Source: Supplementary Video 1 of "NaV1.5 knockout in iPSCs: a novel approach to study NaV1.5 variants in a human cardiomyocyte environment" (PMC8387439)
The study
The authors use CRISPR/Cas9 to knock out NaV1.5, the cardiac sodium channel encoded by SCN5A, in a healthy human induced pluripotent stem cell (iPSC) line. They differentiate the cells into cardiomyocytes (iPSC-CMs) in monolayer culture and compare them with control iPSC-CMs.

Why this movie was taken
It is the control reference, unedited for NaV1.5, to be set beside a matching movie of the knockout. It shows one monolayer of control iPSC-CMs in phase contrast, with no fluorescent marker; grey levels reflect optical differences in the cell layer only. No drug or electrical pacing is mentioned for this movie. Single panel with black bars at the sides. Field of view 1.42 mm x 1.06 mm; no scale bar or clock is seen in the first and last frames. It is displayed at normal speed; many frames are repeats of the one before. Culture age and exact duration are not stated.

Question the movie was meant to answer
What does the control cardiomyocyte monolayer look like, and is there any movement in it over time; if so, where and with what timing?

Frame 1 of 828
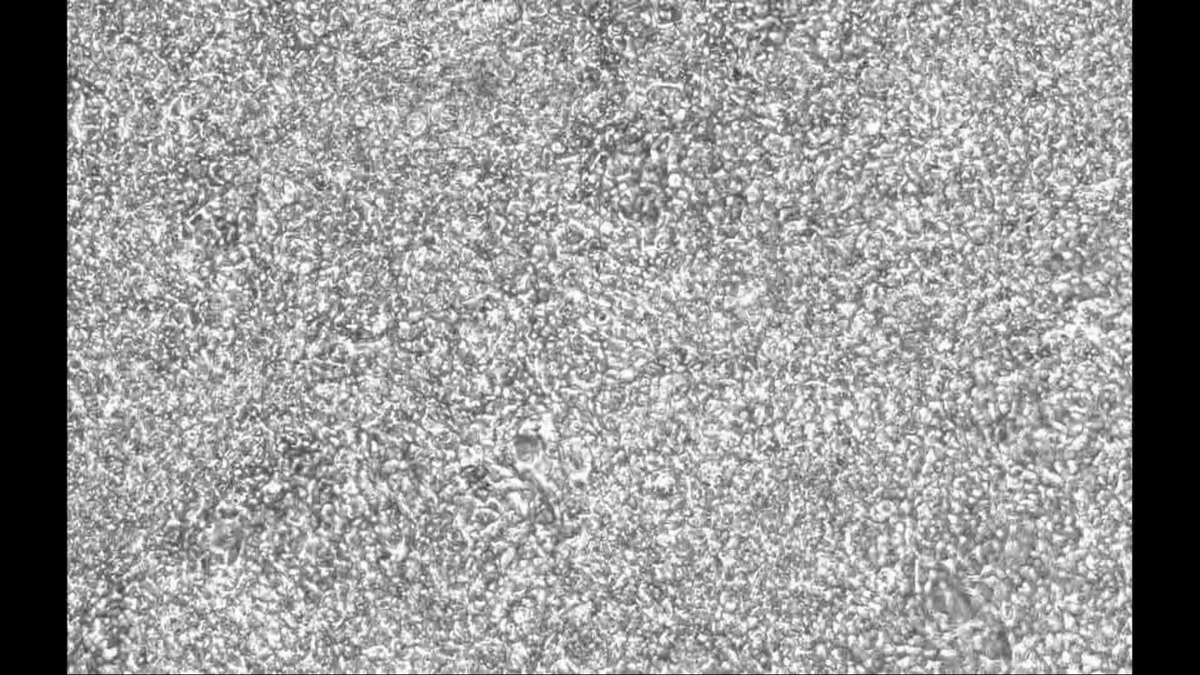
Human iPSC-derived cardiomyocytes form a sheet that can work as one excitable, contractile tissue. In such cultures generally, cells with an unstable resting potential fire spontaneously, because immature iPSC-CMs have little of the stabilising current IK1. NaV1.5 then carries the fast inward sodium current of the upstroke, and gap junctions pass the current to neighbours. Calcium entering through L-type channels, amplified by release from the sarcoplasmic reticulum, lets myosin pull on actin, and adhesions spread that shortening through the sheet. These control cells keep SCN5A intact, so they set the reference for the knockout. The movie can show only the mechanical end of this chain: whether the sheet moves, where and how regularly. It does not measure sodium current or voltage.

Here the cells have grown into a confluent layer, packed so densely that refractile granular bodies cover the whole field and most cell borders cannot be traced. Continuous contact of this kind would favour electrical and mechanical coupling, though junctions themselves are not visible. A few smoother or elongated patches, below the centre and near one lower corner, interrupt the texture; they may be thinner areas, non-myocytes or debris. One still cannot tell whether the sheet is relaxed or contracted, so beating remains to be tested.

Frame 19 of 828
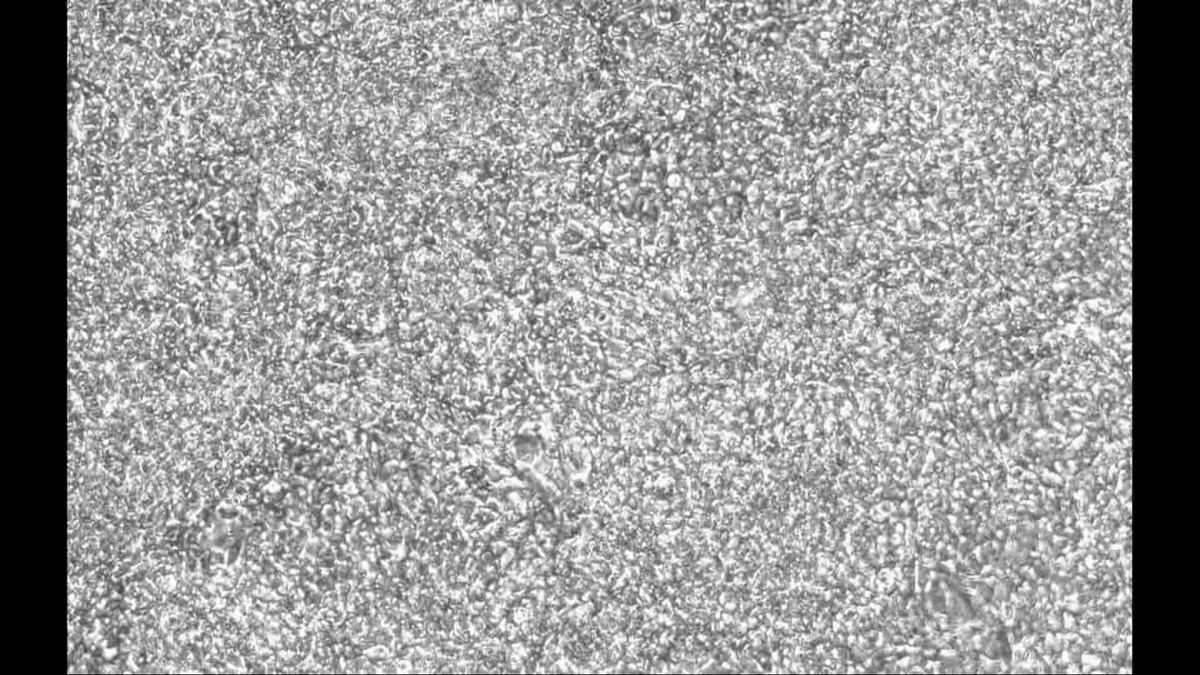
The sheet is contracting. Over these frames the granular cells throughout the field shift by small amounts, typically under a micrometre, in different directions from place to place. They move quickly at first, then more slowly to a peak near frame 17, and by frame 19 they are just past that peak. Because the movement is already rising from the first frame, the beat began before the movie opened.

Movement in every part of the field at once fits a cardiac twitch in a coupled sheet: an action potential reaches all the cells, calcium rises and cross-bridges form. That chain is inferred, since neither calcium nor voltage is seen. The sheet as a whole does not travel, so this is not a shift of the dish. The cells probably pull against neighbours that are shortening at the same time and against a firm substrate, so most of their force becomes tension rather than visible shortening. Landmarks such as the smooth patch below the centre therefore look still to the eye.

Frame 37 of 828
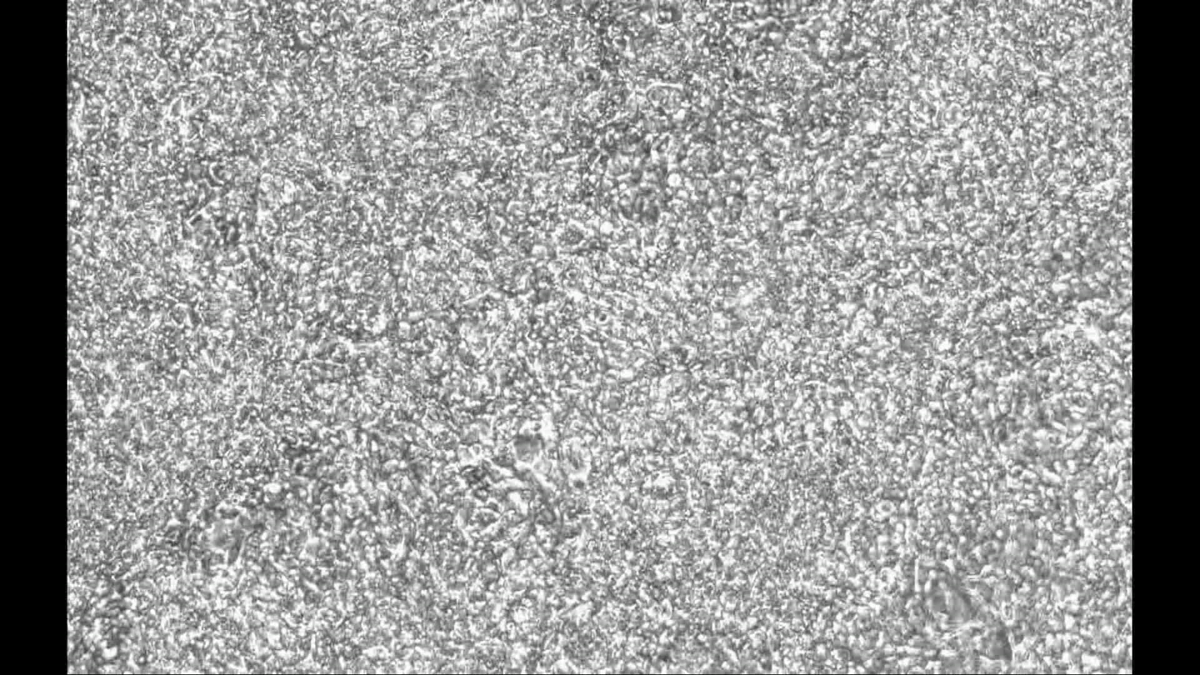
The sheet relaxes. The displaced cells have come half-way back by about frame 22 and four-fifths of the way by frame 25, then creep through the last part until they are essentially at rest by frame 37. Relaxation of this shape, fast and then slow, is what one would expect as SERCA and the sodium-calcium exchanger lower calcium, cross-bridges detach and stretched adhesions and neighbours recoil, although none of these is imaged.

The return shows how small the beat was. A typical patch of cells moves about 0.8 µm, and the largest movement, in granular cells a short way below the round refractile cell above the centre, is about 2.6 µm. The smooth patch below the centre moves only about 0.3 µm, while the elongated strip beside it moves roughly 1.4 µm. The contraction is therefore nearly isometric and uneven from place to place, and shortening may be held back by adhesion to the dish, stiffness or non-myocytes.

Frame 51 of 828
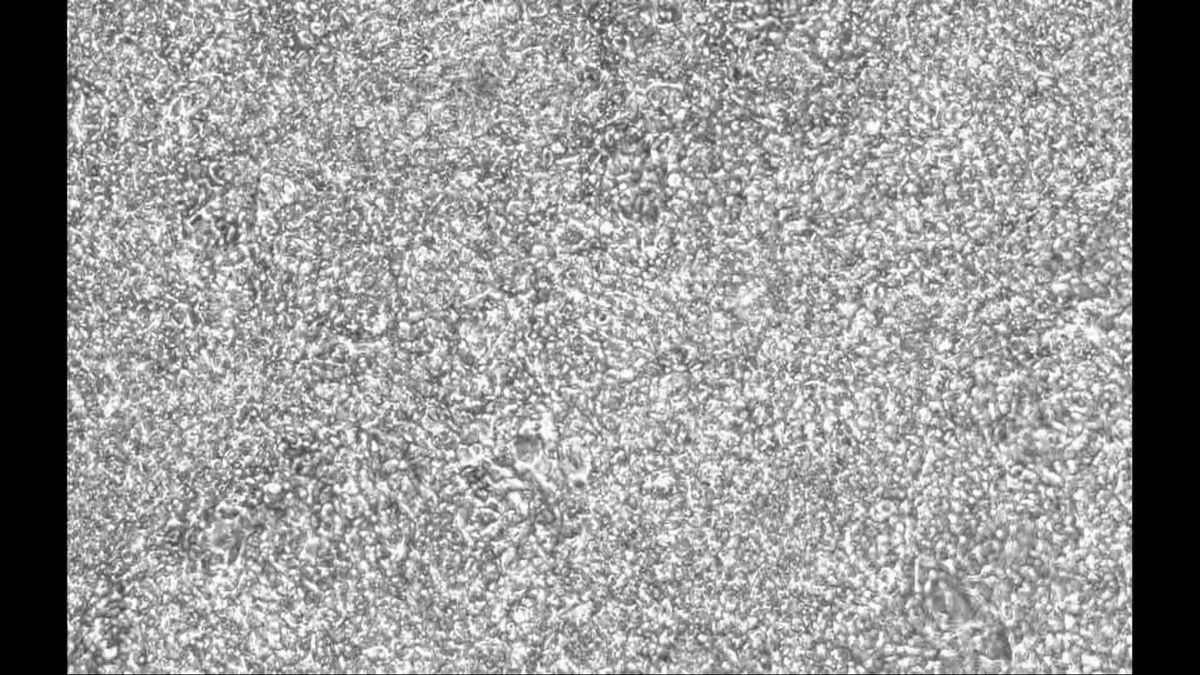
The sheet is now in mechanical rest. Cells that were pulled out of place during the beat have returned, and across this interval they stay within a few per cent of their relaxed positions. The slight changes in granule sharpness have none of the coordinated displacement seen during contraction and relaxation.

This is the mechanical equivalent of diastole: calcium is presumably low, few cross-bridges are attached, and the membrane is probably drifting toward threshold. In immature iPSC-CMs that drift is possible because too little IK1 holds the resting potential down. The pause since relaxation ended is only about 14 frames, roughly half a second at 25 to 30 frames per second, which is ordinary for a spontaneously active culture. A resting sheet does not test the sodium channel upstroke.

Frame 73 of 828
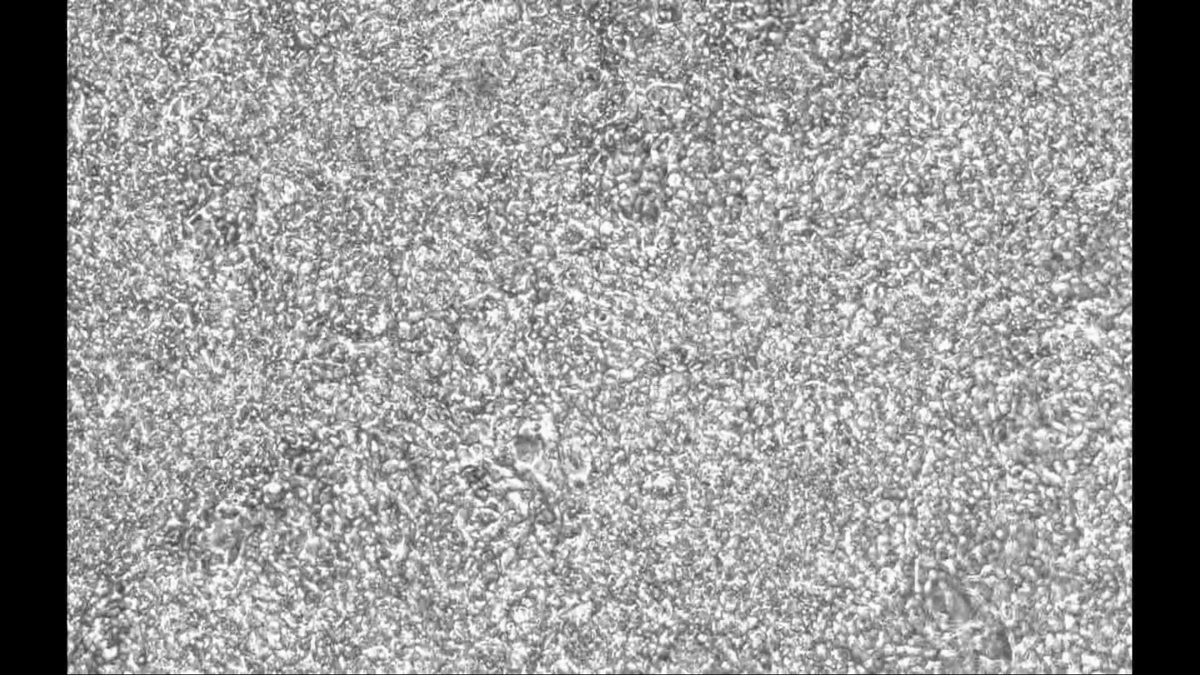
The rest ends and the next contraction is just starting. Cells stay at their relaxed positions until about frame 71, and by frame 73 they have moved about a tenth of the way into a beat. The displacement is too small to see by eye in one frame, but it has the same local directions as the first contraction.

The quiet phase lasted about 34 frames, a little over a second at 25 to 30 frames per second. Because the previous beat was already under way at the first frame, a full cycle takes at least about 72 frames, or 2.4 to 2.9 seconds, so the rate is at most about 21 to 25 per minute. With no pacing mentioned, a spontaneous pacemaker is the likely source, and the long pause probably reflects slow diastolic depolarisation. Which cells lead, and how much sodium current contributes to the upstroke, cannot be read from this motion.

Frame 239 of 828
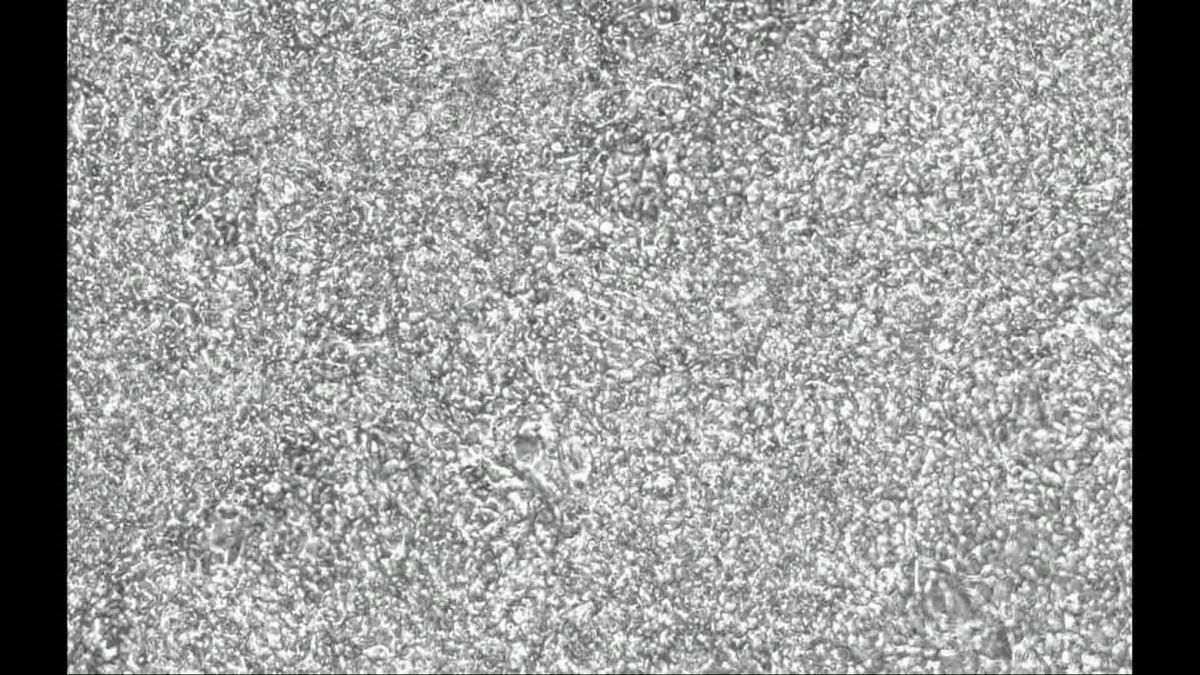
The control sheet beats regularly. The contraction that was starting at frame 73 peaks near frame 89, and two more peak near 161 and 233. They lie about 72 frames apart, or 2.4 to 2.9 seconds at 25 to 30 frames per second. At frame 239 the sheet is relaxing and is about half-way back to rest. After each beat the cells return to their resting arrangement, so the layer stays confluent and anchored and behaves elastically.

Every region of the field takes part, and each beat repeats nearly the same map of small pulls, typically 0.8 µm. Neighbouring cells move together over distances under about 100 µm, while regions 200 µm apart move independently in direction. Compression flicker would not recreate the same directed pattern each time. The likely explanation is that all the cells shorten together and stronger or less firmly attached groups pull weaker ones a little toward them, leaving no net movement of the sheet.

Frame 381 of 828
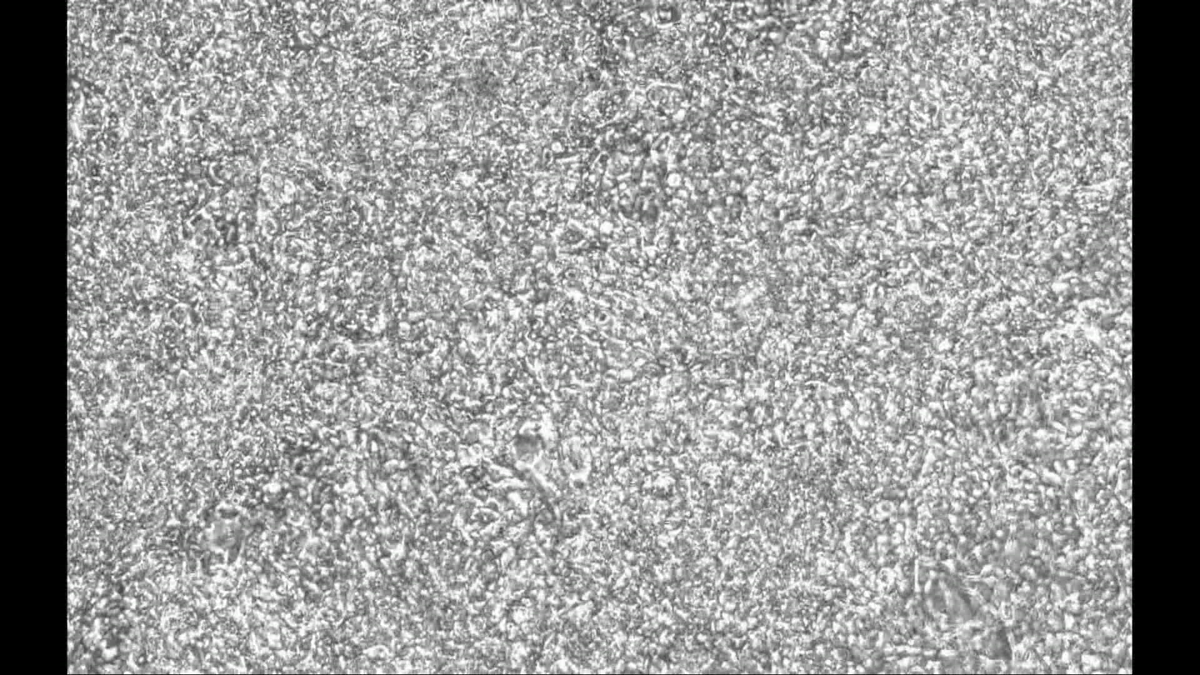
The sheet finishes relaxing, rests, and beats twice more, with peaks near frames 303 and 375. At frame 381 it is in the falling phase, about two-thirds of the way back. The changing clarity of the elongated strip beside the smooth patch belongs to these beats: the strip moves about 1.4 µm while the patch itself moves only about 0.3 µm, and both return.

All parts of the sheet contract together, with no consistent delay from one side of the field to the other. That fits electrical coupling, but it does not reveal the pacemaker or the direction of spread. Control iPSC-CM monolayers in another study conducted at 9 to 11 cm/s when paced (PMC7844414), which would cross this 1.42 mm field in about 12 to 16 ms, half a frame or less at 25 to 30 frames per second. A wave carried by sodium current and gap junctions could therefore pass through here and look simultaneous.

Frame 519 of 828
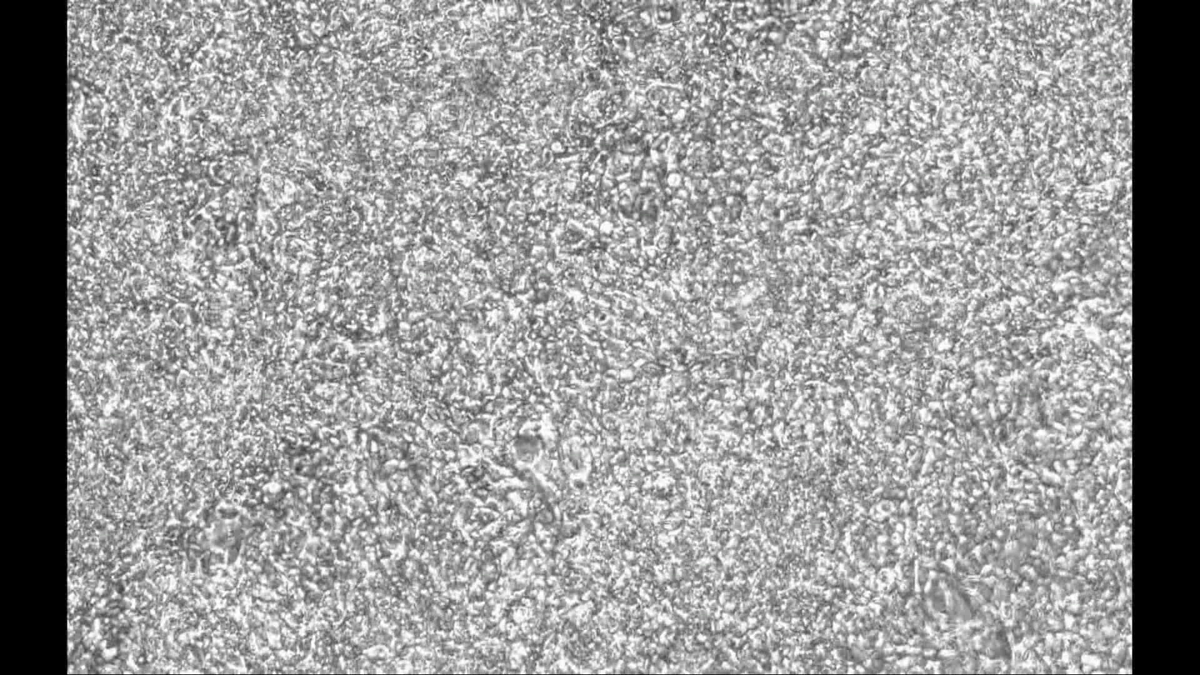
The control sheet keeps beating, with contractions peaking near frames 445 and 513. Frame 519 catches the second one during relaxation, a little more than half-way back to rest. The spacing is slightly shorter than before, about 68 to 71 frames. Recoil after each beat is nearly complete, and there is no contracture, gap or detachment.

The granular cells between the lower-corner patch and the margin change with each beat, but no more than the rest of the field. The patch is the contrast: it moves only about 0.2 to 0.5 µm while granular cells elsewhere move around 0.8 µm. It may be stiffer, more firmly attached, or poor in cardiomyocytes, which the movie cannot separate. Uneven motion of this kind is known from iPSC-CM monolayers on rigid glass or plastic, where regions with the same action potential moved differently because adhesion and contractile strength vary between cells (PMC9299844). The motion alone therefore does not mean that excitation is patchy.

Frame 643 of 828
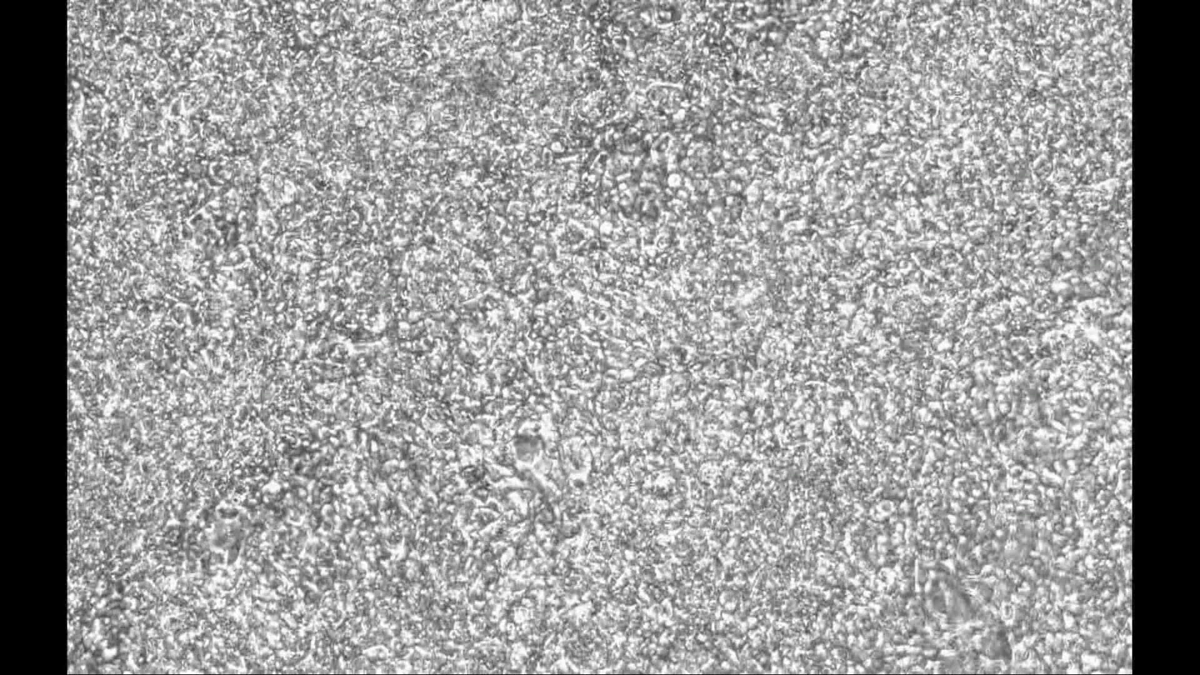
The sheet relaxes, gives one complete beat peaking near frame 579, rests, and at frame 643 is again contracting, about two-thirds of the way up. The next upstroke comes about 67 frames after the last and the one after it about 74 frames later, so the rhythm is regular but not clock-like. Small fluctuations in pacemaking current or calcium cycling could cause such a change, but neither is measured.

The darker, smoother patch beside the bright marginal cluster looks clearer because frame 643 falls within this contraction. The cluster is not stationary: it moves about 1.4 µm with the beat and returns, and cells across the rest of the field move at the same time. This site is therefore not a separate focus. Beating does not isolate NaV1.5's contribution. In a model of a depolarised, spontaneously active iPSC-CM, sodium channels are largely inactivated and L-type calcium current dominates the upstroke (PMC10751953).

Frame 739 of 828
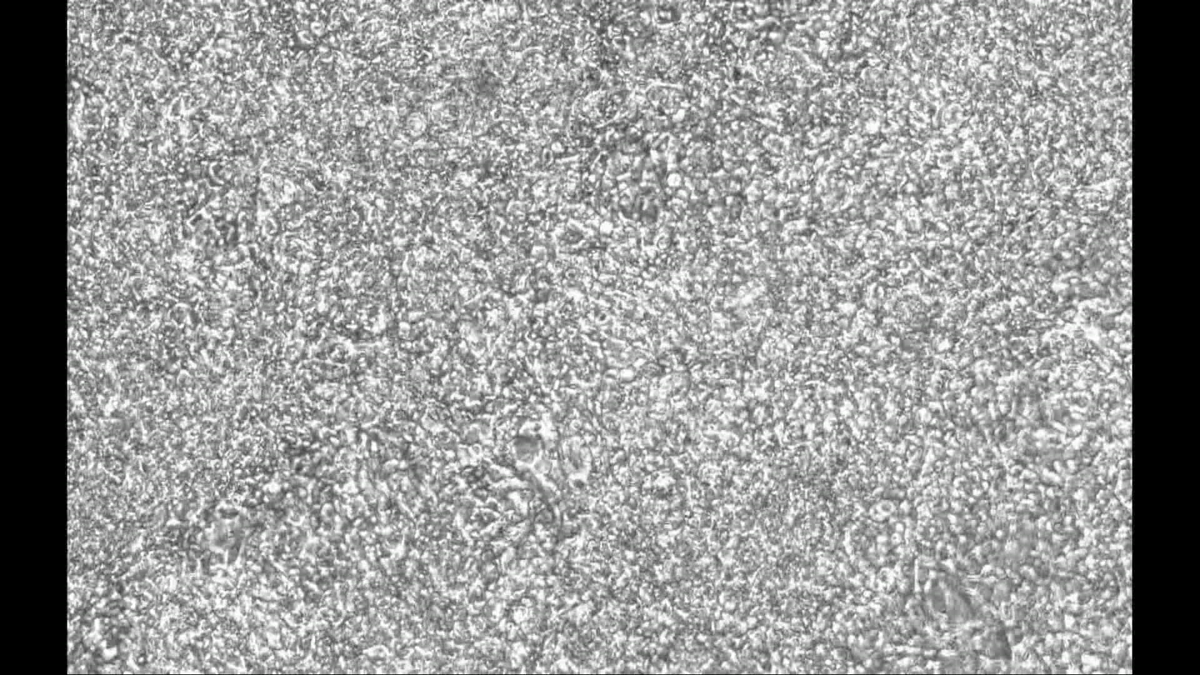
The sheet completes the contraction seen at frame 643, which peaks near 655, then relaxes and rests before beating again with a peak near 731. At frame 739 it is about two-thirds of the way back from that beat. About 76 frames separate these two beats, the longest interval so far, yet the size of the pull is unchanged. The rhythm has slowed slightly without weakening, so the added time falls mainly in the rest between beats. That points to slower pacemaking more than to slower contraction, although the ionic cause is unseen.

The strip beside the smooth patch looks different because it is being released. It moves about 1.4 µm per beat, while the patch hardly moves and serves as a nearly fixed neighbour. The cells at the bright margin cycle at the same time, so the contrast changes at these two places are parts of one shared beat rather than a shifting site of activity.

